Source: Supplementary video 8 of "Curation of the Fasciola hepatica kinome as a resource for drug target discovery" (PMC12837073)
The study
The authors catalogue the protein kinases of the liver fluke Fasciola hepatica, then keep immature and adult flukes in culture with small-molecule kinase inhibitors, the reference drug triclabendazole or the solvent DMSO for up to 72 h. Every 24 h they score worm motility by eye under a stereo microscope: 0 = no movement even after mechanical stimulation with forceps, 1 = minimal, 2 = reduced, 3 = normal movement.

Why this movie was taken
It is one of eight reference clips illustrating the motility scores, four of adult and four of immature flukes. This one shows immature flukes, a stage collected from rat livers four weeks after infection and cultured at 37 °C in RPMI-1640 medium with chicken serum. There is a single view, without fluorescent markers; the worms are seen by ordinary light on a stereo microscope (10x magnification is given for the scoring). The treatment of these worms, the time in culture, whether forceps were used in this clip, the frame interval and the scale are not stated.

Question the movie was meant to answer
How much, if at all, do these immature flukes move during the clip, and in which parts of the body?

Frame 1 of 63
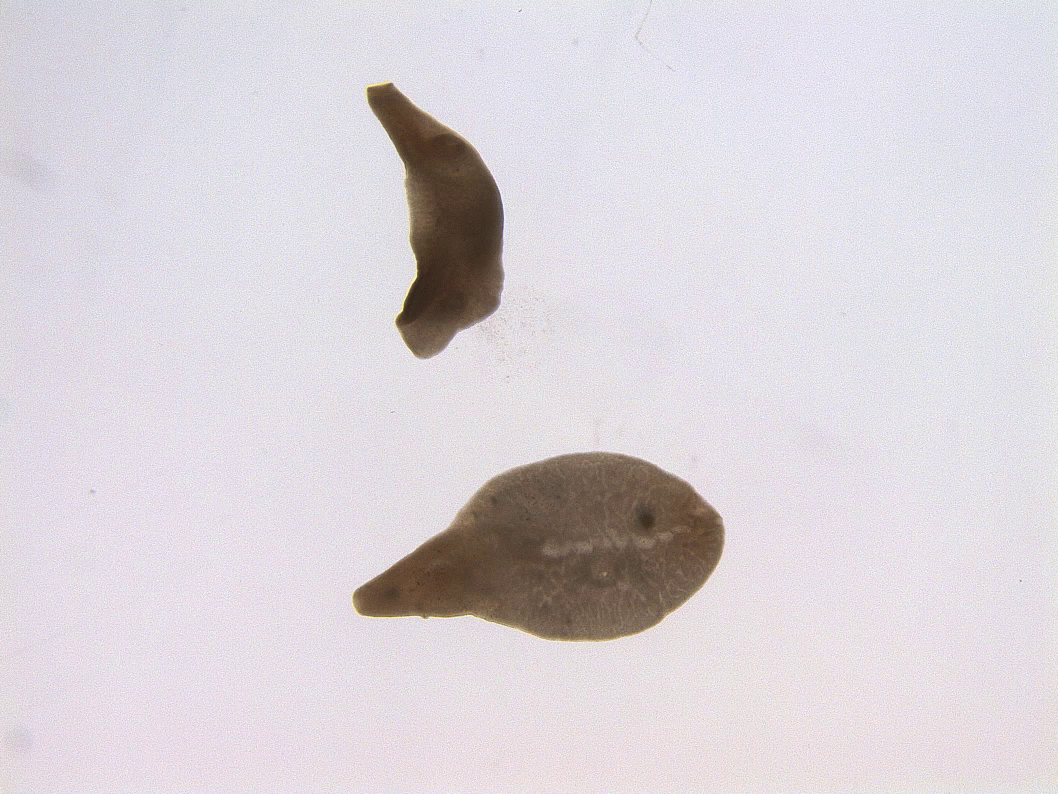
These are two immature liver flukes, flatworms that have no skeleton and move by working circular, longitudinal and diagonal muscle, beneath a syncytial tegument, against the fluid-rich parenchyma. In *Fasciola*, circular contraction lengthens the body, longitudinal contraction shortens it, and one-sided contraction bends or curls it, under the control of paired cerebral ganglia and nerve cords. The anterior cone carries the oral sucker, with the ventral sucker near its base; during migration through the liver, the cone probes and the gut takes in tissue and blood.

The lower fluke lies flat and spread, its narrow cone tapering from a broad leaf-shaped body thin enough to show internal channels. The pale midline streak running toward the rounded rear is probably the excretory bladder, and the fine pale branches are probably its tubules or spaces between gut caeca. The upper fluke is curved along its length with a folded hind margin, so more tissue overlaps and it looks darker; the fine ridges on its concave side suggest shortened, wrinkled body wall. Granules beside its rear may be expelled material, but their origin is unknown.

Both worms look intact, but posture cannot separate active contraction from a fixed or limp state. The clip tests whether neuromuscular activity persists, and where; treatment is unstated.

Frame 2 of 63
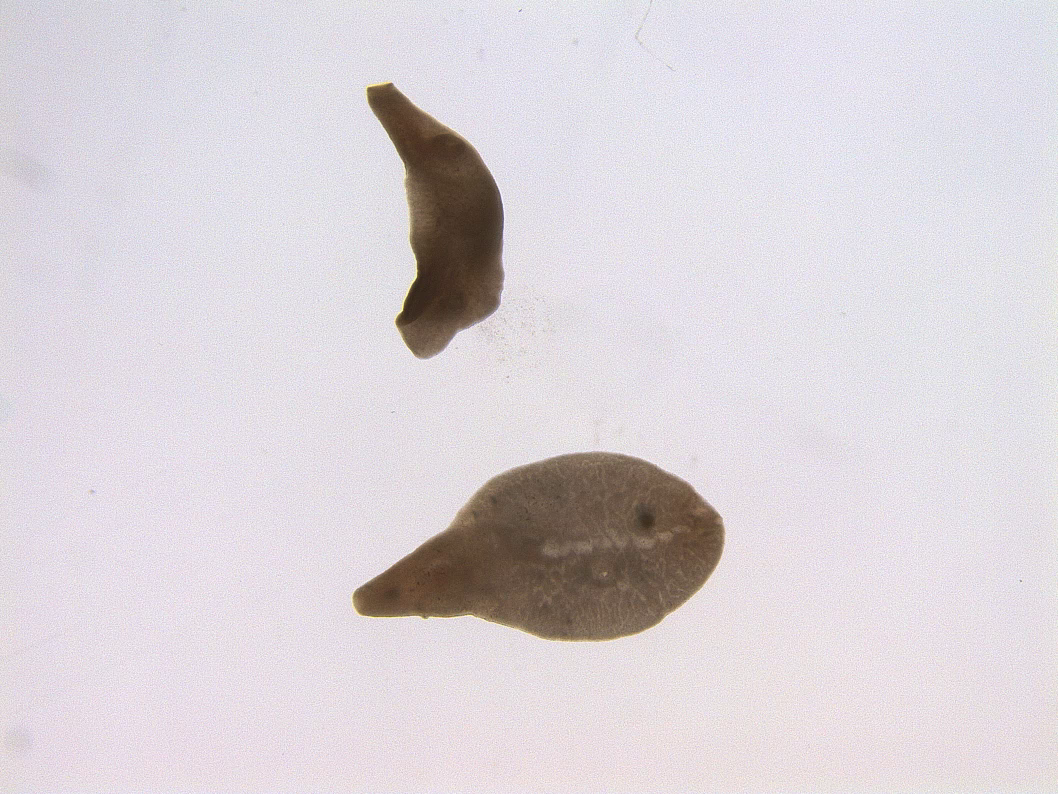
Neither fluke visibly moves over this first interval: both hold the same posture, with the cone tips, body margins and the upper worm's folded rear in the same places, and the lower worm's internal channels keep their arrangement. No wave of circular or longitudinal contraction has crossed either body wall, and neither cone has extended or probed.

One unchanged frame pair says little about muscle function, because the frame interval is unknown and a living fluke can pause between contractions or hold a bend with steady muscle tone. Stillness here therefore fits a brief rest, weak activity or paralysis equally well. Slow shortening of the cone or rippling of the thin lateral margins would separate these possibilities.

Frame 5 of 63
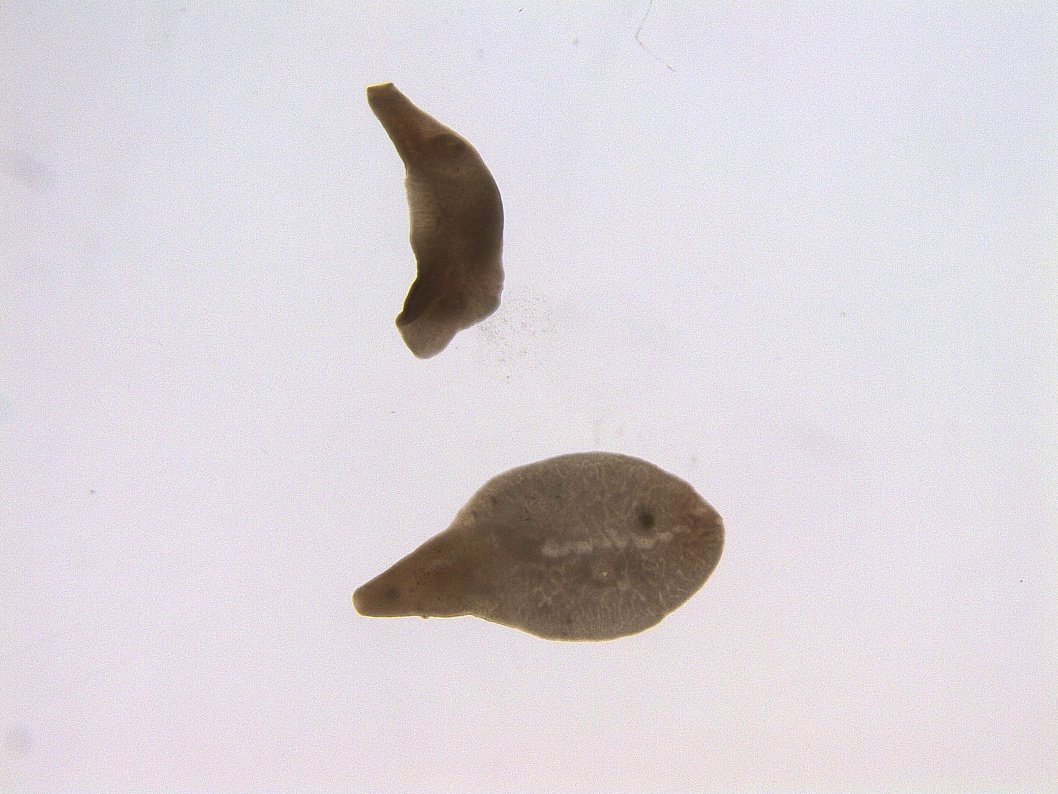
Neither fluke shows a contraction over these three further frames. The cone tips, the lower worm's thin lateral margins and the upper worm's bend and folded rear all keep their outlines, and the lower worm's midline streak and fine branches hold their spacing. The gut and excretory channels lie in soft parenchyma, so even a local squeeze by the body-wall muscle would probably shift or narrow them. Their fixed pattern therefore argues against small internal movements as well as against whole-body bending, at least at this resolution. The ridges on the upper worm's concave side look a little crisper, but the body edge there has not moved, so this is more likely image sharpness than further shortening.

The stillness now spans several frames, which makes vigorous continuous movement less likely during this stretch. With the frame interval unknown, it still cannot separate a pause from weak activity or paralysis.

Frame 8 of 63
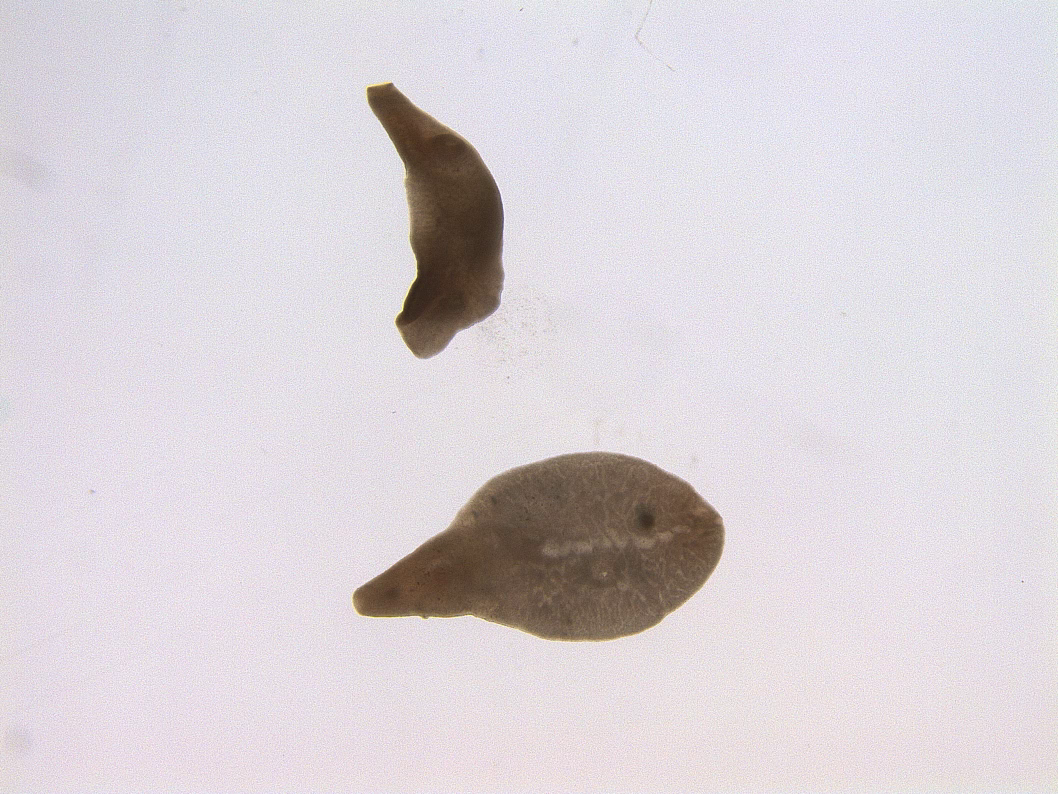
Neither fluke shows a resolvable contraction over these three frames. Both cones keep their length and direction, the lower worm's broad body keeps its outline, and the upper worm holds the same bend and folded rear. The dark spot in the lower worm's hind body, possibly gut contents, stays fixed against the pale midline streak, so there is no sign of the gut or surrounding parenchyma being squeezed.

The granules beside the upper worm's rear do shift, but only by a tiny distance over these few frames, and free particles away from the worms are beginning to drift too. The medium is therefore moving slightly around bodies that are not, so this drift needs no muscle to explain it. No new burst of granules leaves the worm. The upper worm's bend could still be held by sustained muscle tone or be a passive posture. Continued rest in both animals makes low activity more plausible, but it does not show that either has lost the ability to contract.

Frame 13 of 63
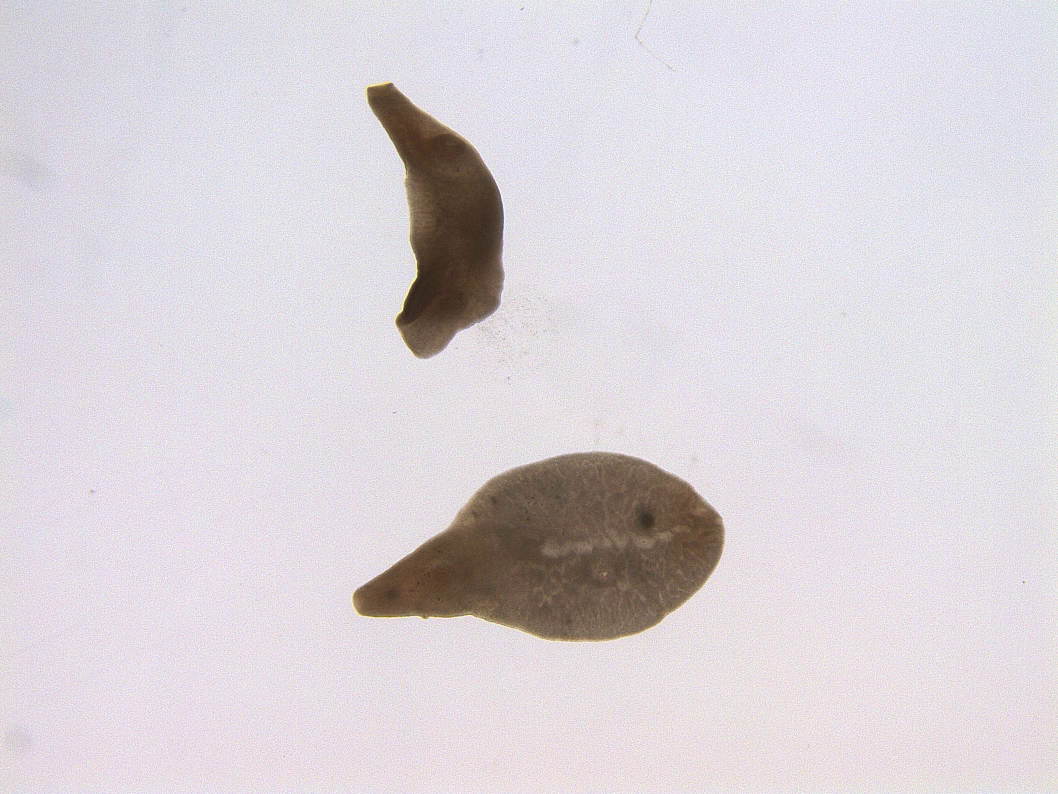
Both flukes remain still through these five frames, and neither shows local activity even where it would be most likely. In active flukes, the cone and its two suckers usually lead the probing, but here both cone tips stay blunt and in place, and the rounded outline at the base of the upper worm's cone, probably its ventral sucker, neither shifts nor changes shape. The lower worm's dark spot and pale midline streak also hold position, giving no sign that muscle is squeezing the parenchyma or moving gut contents.

Any slow change of posture is far too small to see by eye: between the ends of this interval each worm's hind end shifts by less than 0.05% of body length, and nothing is taken up and then released. That fits very low or absent spontaneous movement so far, though sucker or gut movements too small to resolve, and any response to touch, remain untested.

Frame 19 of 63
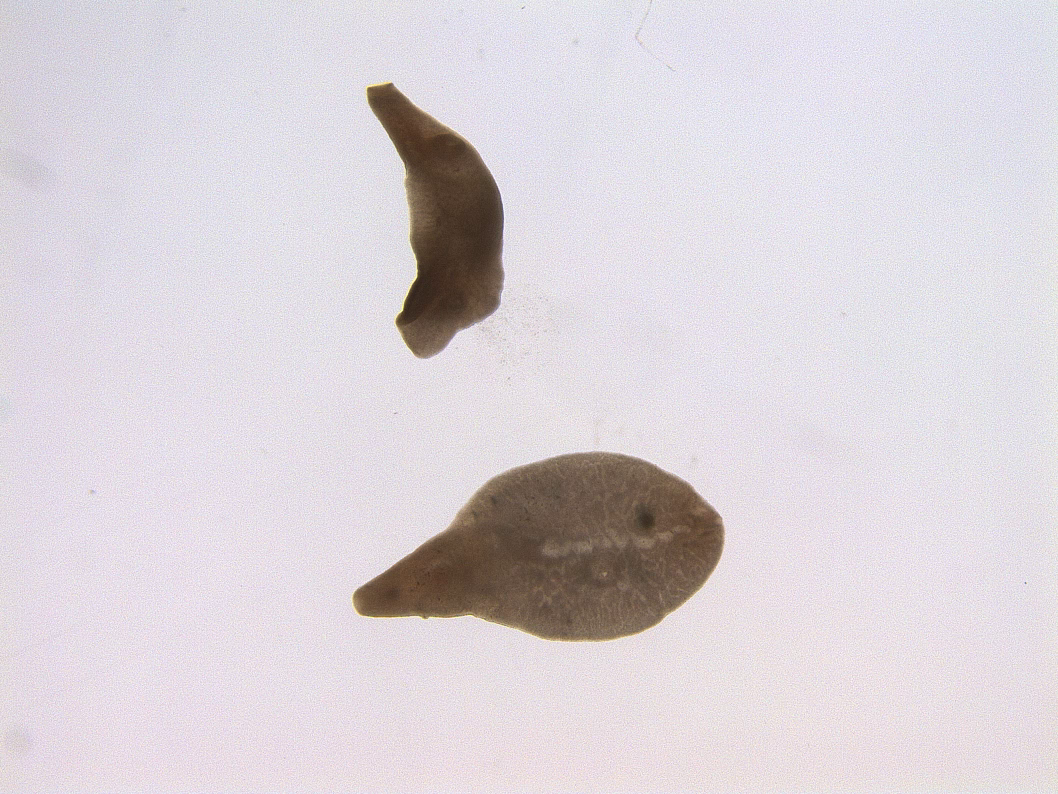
Neither fluke moves visibly over these six frames. The cones, the lower worm's lateral margins and the upper worm's bend and folded rear keep their outlines, with no brief contraction that starts and relaxes in between. The lower worm's dark spot and midline streak also stay together, so its body-wall muscle is not visibly squeezing the tissue inside.

The two animals are at rest in very different shapes, one flat and spread, the other bent. Measured since the first frame, both have crept very slightly: the upper worm's hind tip has moved toward its body by about 0.15% of body length and the lower worm's rear by about 0.06%, at an even pace. A muscle twitch would start and stop, so this creep is more likely passive settling in slowly moving medium, although a very slow change of tone would look similar.

Nearly a third of the clip has now passed without visible spontaneous movement, which makes strongly reduced or absent motility more likely for this stretch. It does not establish a score of 0, because that requires no response to forceps, and no touch is visible so far.

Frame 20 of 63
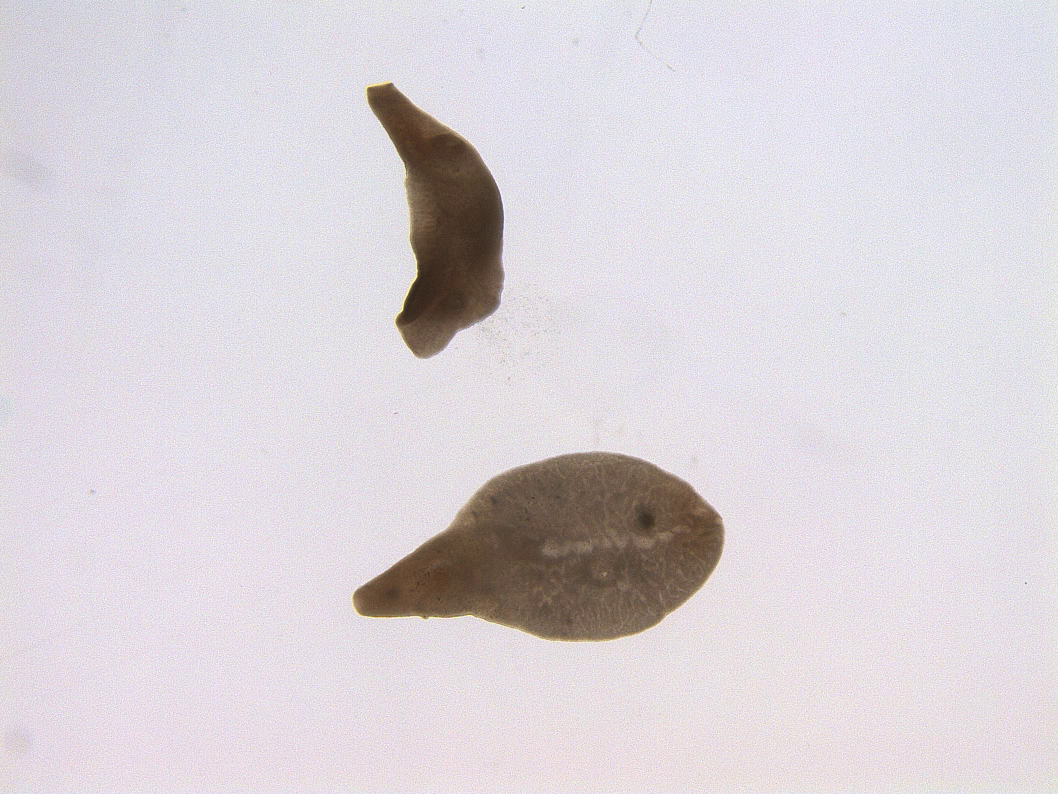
Neither fluke moves over this single frame step. Both cones, the lower worm's margins and internal channels, and the upper worm's bend and folded rear stay in place, so no contraction of the body-wall muscle is visible in either animal. The largest difference between the two frames is a faint tint change in empty medium, away from the worms, which says nothing about the tissue.

One more still frame adds little to the case for strongly reduced or absent spontaneous movement. It remains open whether the muscle is relaxed, holding steady tone or unable to contract, because all three would leave these outlines unchanged and no forceps have entered the view to test a response.

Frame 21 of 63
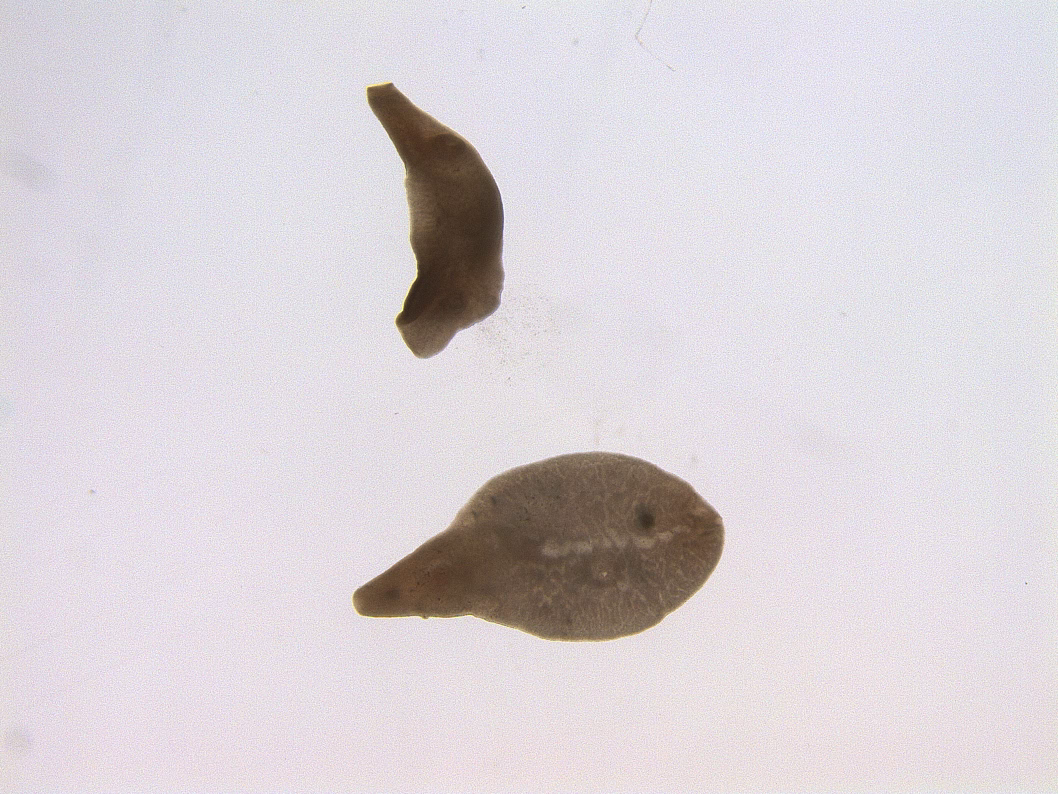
Neither fluke moves over this single frame step. The lower worm's rear margin, dark spot and fine branches stay in register, and the upper worm keeps its bend and folded hind end, so no body-wall contraction is visible in either animal.

The lower worm's pale midline streak also keeps its width and its beaded outline right up to the hind tip. In *Fasciola* the excretory bladder opens through a pore at the rear, so if this streak is the bladder, it is neither visibly emptying nor being squeezed. That adds little on its own, because flukes need not discharge the bladder continuously and one step may be very short. Strongly reduced or absent spontaneous movement remains the best reading so far, with the response to touch still untested.

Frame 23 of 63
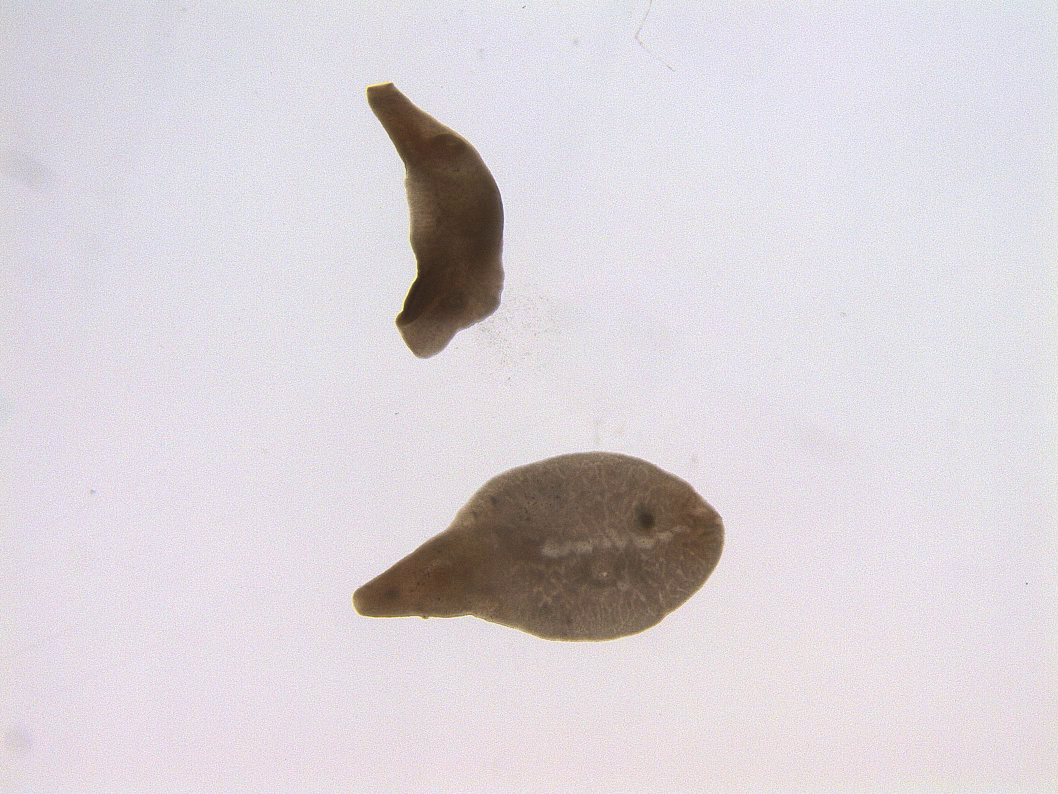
Neither fluke moves over these two frame steps. The cones, the lower worm's margins, dark spot and midline streak, and the upper worm's bend and folded rear all stay in register, so no contraction of the body-wall muscle is visible in either animal; the largest difference is again in empty medium.

That both worms stay still together carries some weight. Each has its own ganglia and nerve cords, so two active animals would probably pause at different times, and a long shared stillness is more easily explained by something acting on both, such as drug exposure, poor condition or cooling away from 37 °C. The clip cannot choose among these, and with an unknown frame interval a shared short rest is still possible. Strongly reduced or absent spontaneous movement remains the best reading, with no touch visible yet.

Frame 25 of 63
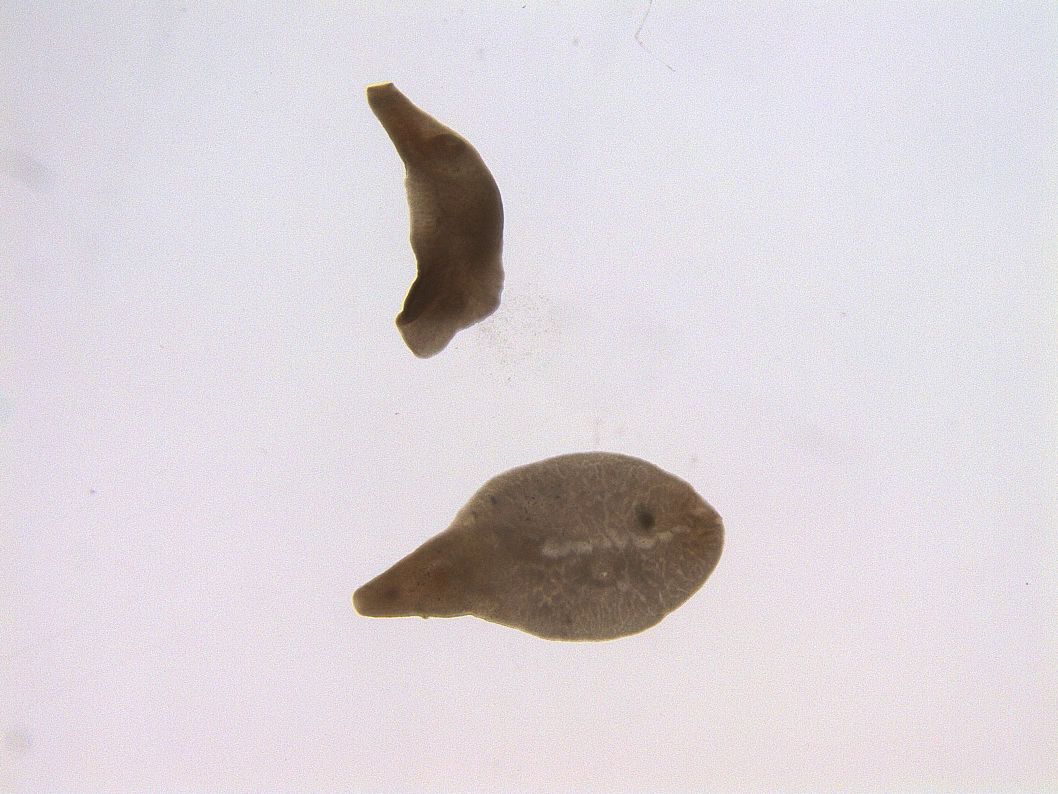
Neither fluke moves over these two frame steps. The cone tips, the lower worm's margins, dark spot and midline streak, and the upper worm's bend and folded rear all hold their positions, so the body-wall muscle shows no visible contraction or relaxation in either animal. The upper worm's squared-off cone tip, where the oral sucker sits, neither extends nor changes its outline, so there is no sign of probing or of the sucker gripping.

The first of the two steps nearly repeats the same image, so this interval tests the muscle only about once and adds little to the case for strongly reduced or absent spontaneous movement. It says nothing new about the cause. Muscle that has lost its nerve drive, muscle that cannot contract and muscle simply at rest would all look the same here. No forceps have touched either worm in view, so whether they can still respond remains untested.

